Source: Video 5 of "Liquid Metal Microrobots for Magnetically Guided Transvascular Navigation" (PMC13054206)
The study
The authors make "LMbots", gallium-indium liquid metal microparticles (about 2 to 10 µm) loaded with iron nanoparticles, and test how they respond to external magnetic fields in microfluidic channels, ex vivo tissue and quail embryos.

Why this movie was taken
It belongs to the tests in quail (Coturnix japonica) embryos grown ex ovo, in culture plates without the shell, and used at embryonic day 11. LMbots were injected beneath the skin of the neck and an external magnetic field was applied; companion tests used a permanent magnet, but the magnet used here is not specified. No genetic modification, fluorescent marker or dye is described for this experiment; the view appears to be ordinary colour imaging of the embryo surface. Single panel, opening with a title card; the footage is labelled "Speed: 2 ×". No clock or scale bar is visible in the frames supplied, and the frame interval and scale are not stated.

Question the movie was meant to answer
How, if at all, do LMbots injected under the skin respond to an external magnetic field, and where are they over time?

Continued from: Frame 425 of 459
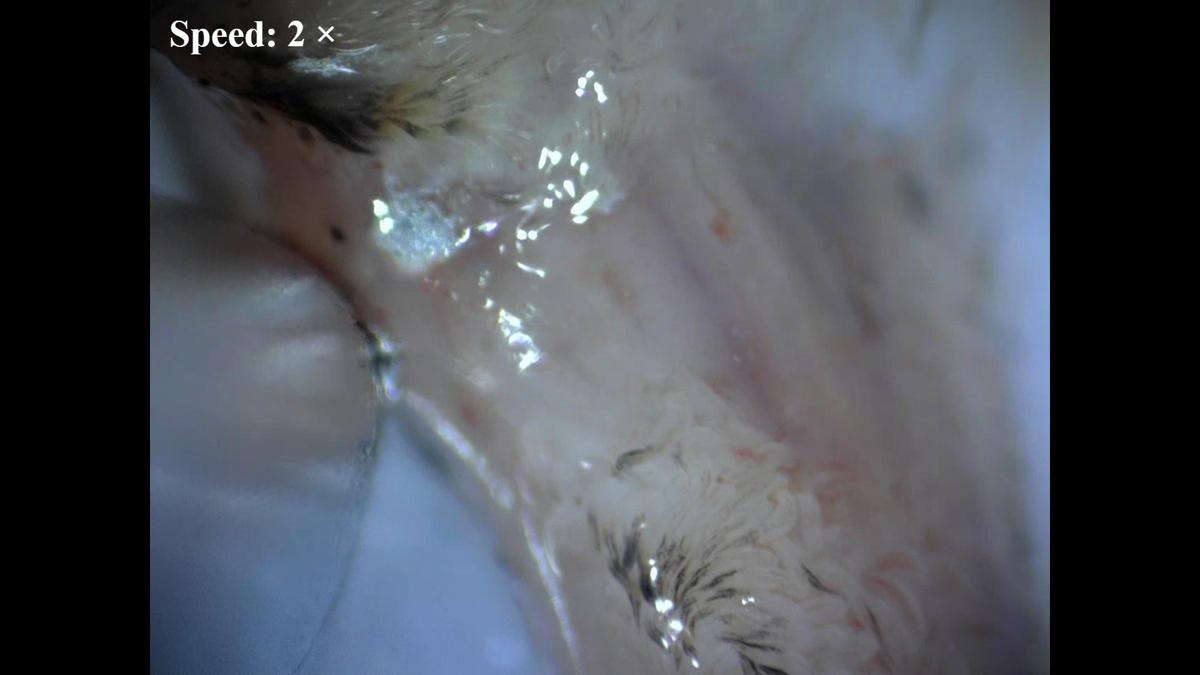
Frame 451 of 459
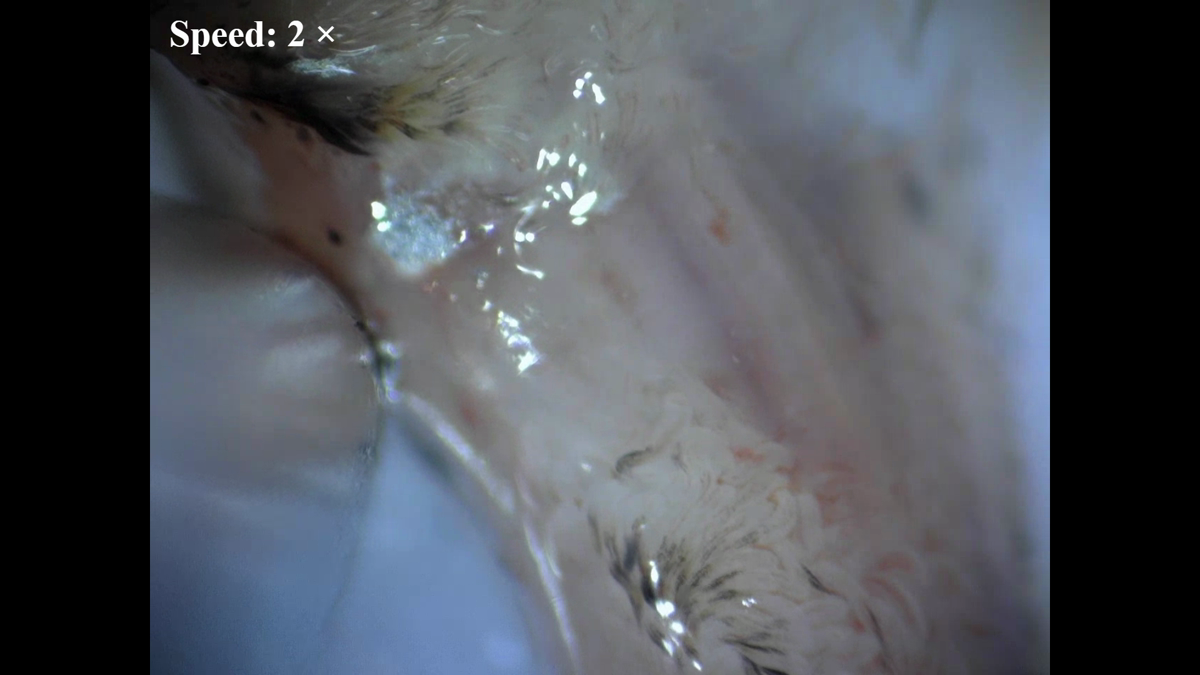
The upper neck skin is still creeping toward the rounded body, and the LMbot deposit goes with it. The pigmented spot and the deposit shift together by only about 4% of the deposit's width. The upper feathers and the distant reddish spot move about half as far, and the body stays essentially still. Per frame, the creep is about two-thirds as fast as in the previous interval, so it is slowing, as viscoelastic dermis does when its load stays steady and collagen tension builds.

The skin closest to the contact again moves less than the deposit, so the pull still seems to centre near the LMbots rather than at the contact. The gap between deposit and spot stays constant, and the deposit remains one granular mass with no particles trailing away, so the LMbots move together with the skin, not through it. The fluid bridge persists, and its upper glint only flickers, so it gives no evidence of material reaching the body. Navigation of particles through tissue remains undemonstrated this close to the end.

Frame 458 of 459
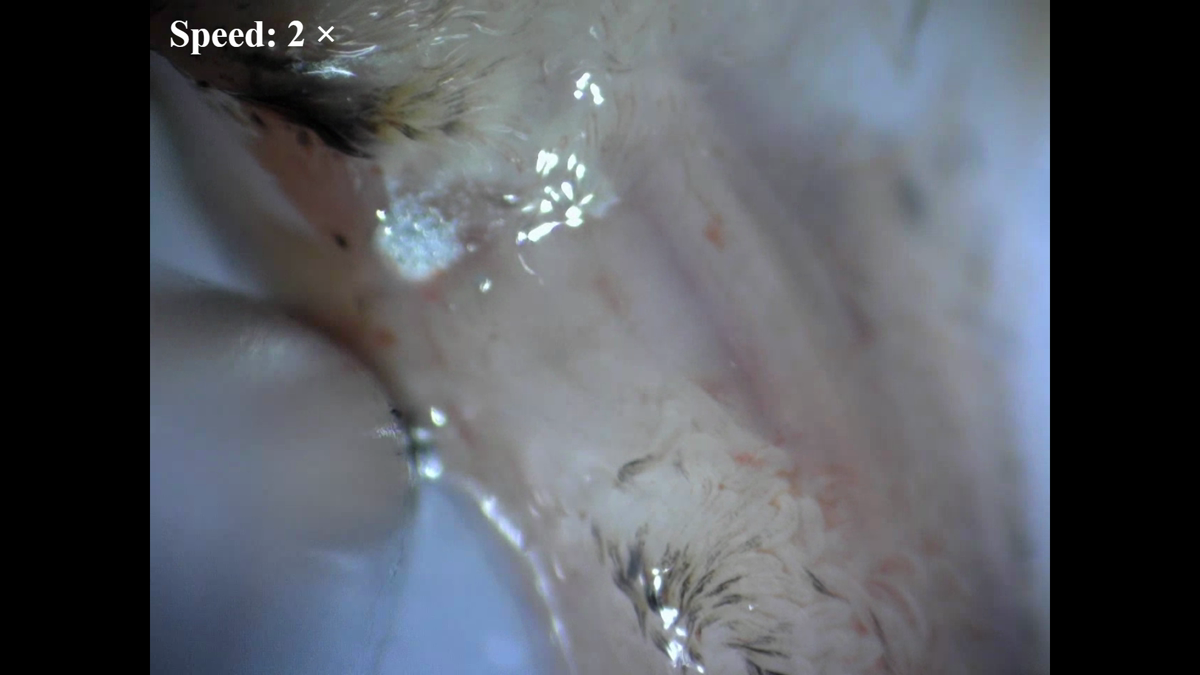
The neck skin is dragged once more, then partly springs back, and the LMbot deposit does the same. The rounded body slides abruptly along the margin toward the lower feathers, by roughly a deposit width, then stays nearly still. At the slide, the deposit and pigmented spot move along the neck with it by less than a tenth of the deposit's width. Over the next few frames both draw away from the margin by a similar amount. The distant reddish spot shifts toward the new contact, while the upper feathers hold.

The first movement is probably adhesion or friction acting through the collagen network. The return could be elastic recoil as that grip slips, and it also fits a weaker magnetic pull, because the body is now farther from the deposit.

Skin at the margin first looks drawn straight, then curves around the body, exposing an orange patch already visible at the edge. That fits settling contact better than fresh bleeding. The droplets at the body's tip travel with it, as they have throughout, and still join it to the wet margin. Broad wet glints vanish at once, again suggesting altered tilt or lighting.

With no gap opening between deposit and spot and no particles trailing, the footage ends with LMbots and skin moving together. The body is probably a tool, perhaps the magnet, but nothing identifies it.

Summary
The quail embryo's neck skin is a soft, hydrated collagen sheet that holds the probable LMbot mass in place. The particles have no propulsion of their own, so a magnetic pull must overcome matrix resistance and cohesion between particles. Times are frame numbers, because the interval is not given.

The deposit first appears at frame 91 as one granular mass beside the upper feathers. When a rounded body approaches at frame 104 and stays until 268, the deposit shifts toward it by nearly a fifth of its own width, quickly at first and then slowly. Nearby skin follows less and less with distance. The body's retreat (272 to 288) brings a small recoil, and its return (299) a new pull. From 336 to 358 the body meets the neck margin in projection, and skin and deposit turn together. From 358 to 451 the upper neck creeps toward the body, most strongly around the deposit. By 458 a further slide drags skin and deposit along, followed by partial recoil. Since frame 97 the deposit has shifted by about 0.6 of its width, the nearby pigmented spot by about 0.5, and feathers and distant skin by about 0.3.

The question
The movie answers this partly. The probable LMbot mass stays beside the upper feathers throughout (frames 91 to 458), intact and with no visible trail of particles. It probably does respond to the body. In the first approach (97 to 194) the deposit moves toward it by about 15% of its width. The pigmented spot moves about half as far, and a skin mark between deposit and body hardly moves, although a gap is still visible. A pull centred on the deposit, dragging nearby dermis, explains this better than a push, a neck movement or camera drift. The small recoil and renewed pull at 272 to 299 agree. Later steps (343, 358, 458) are mainly skin carried by contact.

The response is a mass and its skin moving together by a fraction of a deposit width. Particles travelling freely through tissue, as the title's "navigation" might imply, are not seen. Field state is not shown and the body is unidentified. Its smooth surface, its unchanging clump of debris and droplets, and its manipulated movements suggest a tool, perhaps the magnet. There is no control with a nonmagnetic tool or without LMbots.

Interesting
The upper neck skin creeps gradually while the body is nearly still (367 to 451), and the motion peaks around the deposit and fades with distance. The dermis may be yielding viscoelastically to a magnetic load on the LMbots, or relaxing after contact. I am confident of the movement, moderately so of a magnetic contribution. Step loading with a nonmagnetic probe of the same shape, with and without LMbots, while tracking surface marks would separate these.

The skin at the deposit's rim is reddened from frame 91 onward and moves with the deposit. This could be a needle bleed, trapped blood or a normal vessel. I am confident that it persists, but unsure of its cause. Imaging before injection, sham injections, flow imaging and histology would tell.

The neck makes no unmistakable spontaneous movement, although quail embryos of this age are normally motile. It may have been in a pause, restrained, cooled or depressed. Confidence is low, because the footage is short. Longer wide-field recordings at controlled temperature, with heart rate and untreated controls, would test this.

